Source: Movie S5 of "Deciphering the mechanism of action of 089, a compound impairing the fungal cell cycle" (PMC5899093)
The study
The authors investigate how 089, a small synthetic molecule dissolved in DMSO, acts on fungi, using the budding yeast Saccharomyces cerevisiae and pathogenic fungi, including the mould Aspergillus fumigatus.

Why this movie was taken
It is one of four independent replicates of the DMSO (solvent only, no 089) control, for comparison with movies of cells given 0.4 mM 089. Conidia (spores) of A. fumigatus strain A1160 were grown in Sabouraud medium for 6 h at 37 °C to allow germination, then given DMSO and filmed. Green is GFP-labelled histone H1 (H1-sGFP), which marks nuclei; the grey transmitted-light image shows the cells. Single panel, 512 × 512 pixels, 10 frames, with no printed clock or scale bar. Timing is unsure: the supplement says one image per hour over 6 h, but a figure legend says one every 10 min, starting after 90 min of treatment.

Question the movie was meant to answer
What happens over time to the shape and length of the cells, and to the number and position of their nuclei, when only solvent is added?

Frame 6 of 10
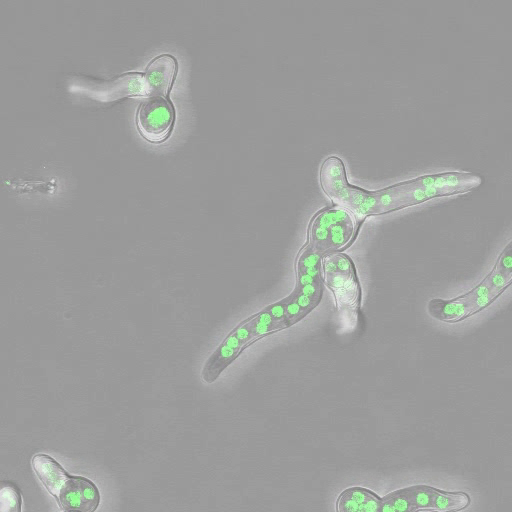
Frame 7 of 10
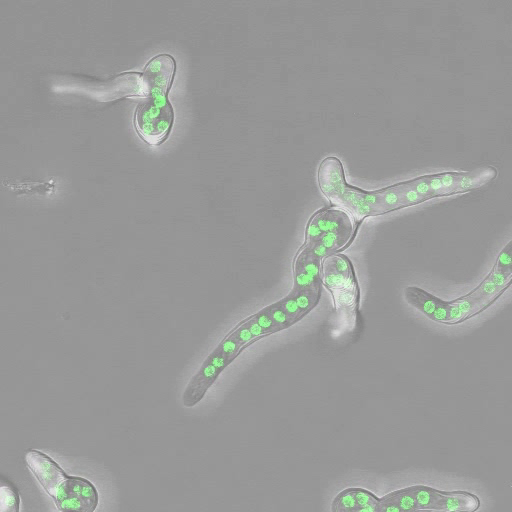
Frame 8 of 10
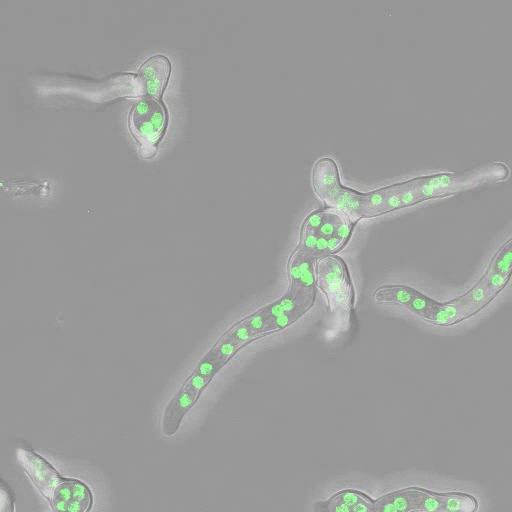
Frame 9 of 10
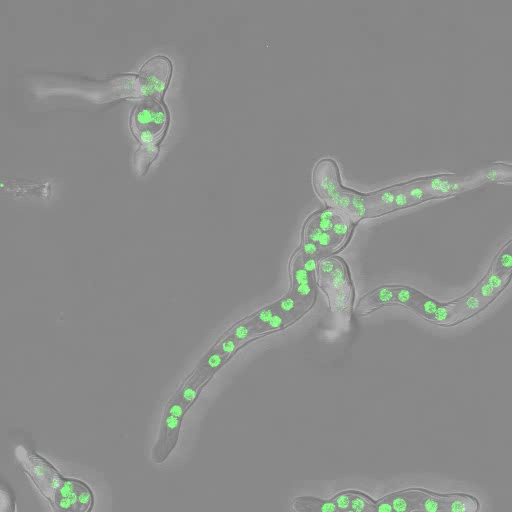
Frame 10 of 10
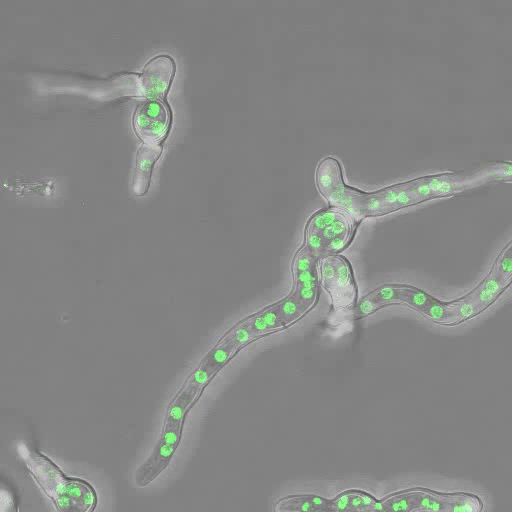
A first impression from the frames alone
A hypha bends repeatedly, slows and ends at a neighbouring germling while its nuclei keep advancing into the apex. The frames show the hypha changing course from downward to sideways, slightly upward, then down again, ending at the flank of the small germling. Its tip advances clearly in frames 6-8 but only slightly in frames 8-10. Between frames 9 and 10 the leading nuclei still move forward, most at the front and least behind, so the nucleus-free apex of frame 9 shrinks and a nucleus sits almost at the tip. The downward tube of the central germling, still growing, keeps its nucleus-free apex. Inference: tip growth stalls on contact or near approach while nuclear transport continues, so apical nuclear exclusion depends on growth. Homing toward the neighbour is possible but is one case. The tip may instead slide under the germling and leave focus.

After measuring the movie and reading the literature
Hypha reaches a neighbour; a stall is unproven
One growing fungal thread kept its speed until it reached a neighbouring young cell, and its apparent stop in the single last frame, with nuclei close behind, may only mean that its tip was hidden by the neighbour.

No test in this movie can decide whether the tip stopped: there is no z-stack, no later frame, and the tip is not resolved in frame 10. The claim rests on one hypha and one interval.

The hypha enters from the right, winds, and reaches the flank of a germling at frames 9-10. After drift correction its tip advanced 22, 22, 29, 25 and 28 pixels per frame from frame 4 to 9, so there is no slowing in 5 of 5 intervals before arrival; the reported slowing from frame 8 is half wrong. Only the last visible step is short, 9.5 pixels. The leading nucleus moved 25 pixels in that interval, within its earlier range of 19-36, and the front nuclei had already outrun the rear ones before contact.

My preferred reading is that the hypha passed above or below the germling's out-of-focus tube (about 60%). In replicate S7 one hypha met a germling tube, seemed to shorten its step, and a tube with nuclei then appeared beyond it, although that tube could be the germling's own.

Several measurements go against me. A structure on the far side of the germling in frame 10 looked like an emerging tip, but after normalising contrast the rise is only 1.2- to 1.5-fold and mostly began before arrival. The final 19-pixel gap from visible end to first nucleus is shorter than all 32 other gaps measured. In S8 one hypha slowed from 25 to 14 pixels per frame around side contact with a germling, with a mildly shorter gap, then recovered. A genuine slowing at contact is therefore about 25% likely.

The broader inference, that apical exclusion of nuclei depends on growth, is untested in cause. Tip step and gap correlate across 21 intervals of three hyphae (Spearman 0.75), but the intervals are not independent and the two quantities are linked by construction. One free hypha that nearly stopped kept a 25-pixel apex, and in S6 a tube touching a neighbour's flank showed no nuclear advance. Homing is not needed to explain bends that isolated hyphae also make.

The nearest opened work shows hyphae meeting walls or channels that turn, split or pass, often without loss of speed. The source paper prints this frame in Fig 4e without comment, and its timing statements conflict. I rate the apparent stop as most likely a projection artefact and of low interest.

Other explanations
1. Genuine slowing or stall at contact while nuclei catch up, probability 0.25. For: 9.5 px visible step, 19 px gap, and temporary slowing with a mildly shorter gap in S8. Against: one interval with a hidden tip; S8 slowed by about 40% but did not stop and kept at least 26 px; S6 contact showed no nuclear advance; a near-stopped free hypha kept its apex. Not excluded.

2. Homing and fusion, 0.08. For: tip-to-flank meetings in S5 and S6. Against: no opened wall or nucleus passing between cells seen; no approach-angle statistics possible; hyphae with no neighbour in reach also wind (S7 lower hypha, S6 upper hypha). Untested.

3. Deflection or tip splitting at contact, 0.07. No turned or split tip seen by frame 10, but part of the tip region is hidden.

4. Drift, repeated frames or display scaling. Drift was corrected; positions differ in every frame; background falls from 152 to 136 and 130 in frames 9-10. This cannot create the short step, but it did inflate the raw texture signal.

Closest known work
Nearest opened: PMC6613077 (by search words). Neurospora crassa tips meeting walls: acute contact leaves extension unchanged; near-orthogonal contact collapses the Spitzenkörper and splits the tip within minutes, without the delay in extension. Same: tip meets an obstacle. Differs: rigid wall, species, no apex-to-nucleus distance in the passages read.
PMC8092280 (opened by search words): GFP nuclei in A. nidulans and A. oryzae passing 1 µm channels without arrest, filmed every 10 min; N. crassa often stops. Differs: channels, not neighbours.
PMC4371639 (opened by search words): Candida albicans hyphae reorient along barriers.
PMC2728830 (opened by search words): review; neighbours usually avoid each other and may fuse tip-to-side.
PMC5937734, PMC5811552 (not opened, listed): germling or cell fusion in other fungi.
Left as new if real: loss of the nucleus-free apex at contact with a neighbour, for which this movie gives one unresolved case. The search covered open papers' titles and abstracts only.

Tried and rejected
- Slowing from frame 8: rejected (28 px in f8-9).
- Nuclear gradient as a contact response: rejected, present in f7-8.
- Emerging tip by texture: tried and weak after contrast normalisation.
- My earlier statement that the S8 hypha passes at full growth: wrong; it slows from 25 to 14 px around contact and recovers.
- My earlier statement that S6 has no such meeting: wrong; a tube reaches a neighbour's flank.
- Front-nucleus dimming as proof of crossing: rejected; an unobstructed nucleus is equally dim.
- Fusion: no opened wall or nuclear transfer seen.
- Treated S1: no contact.

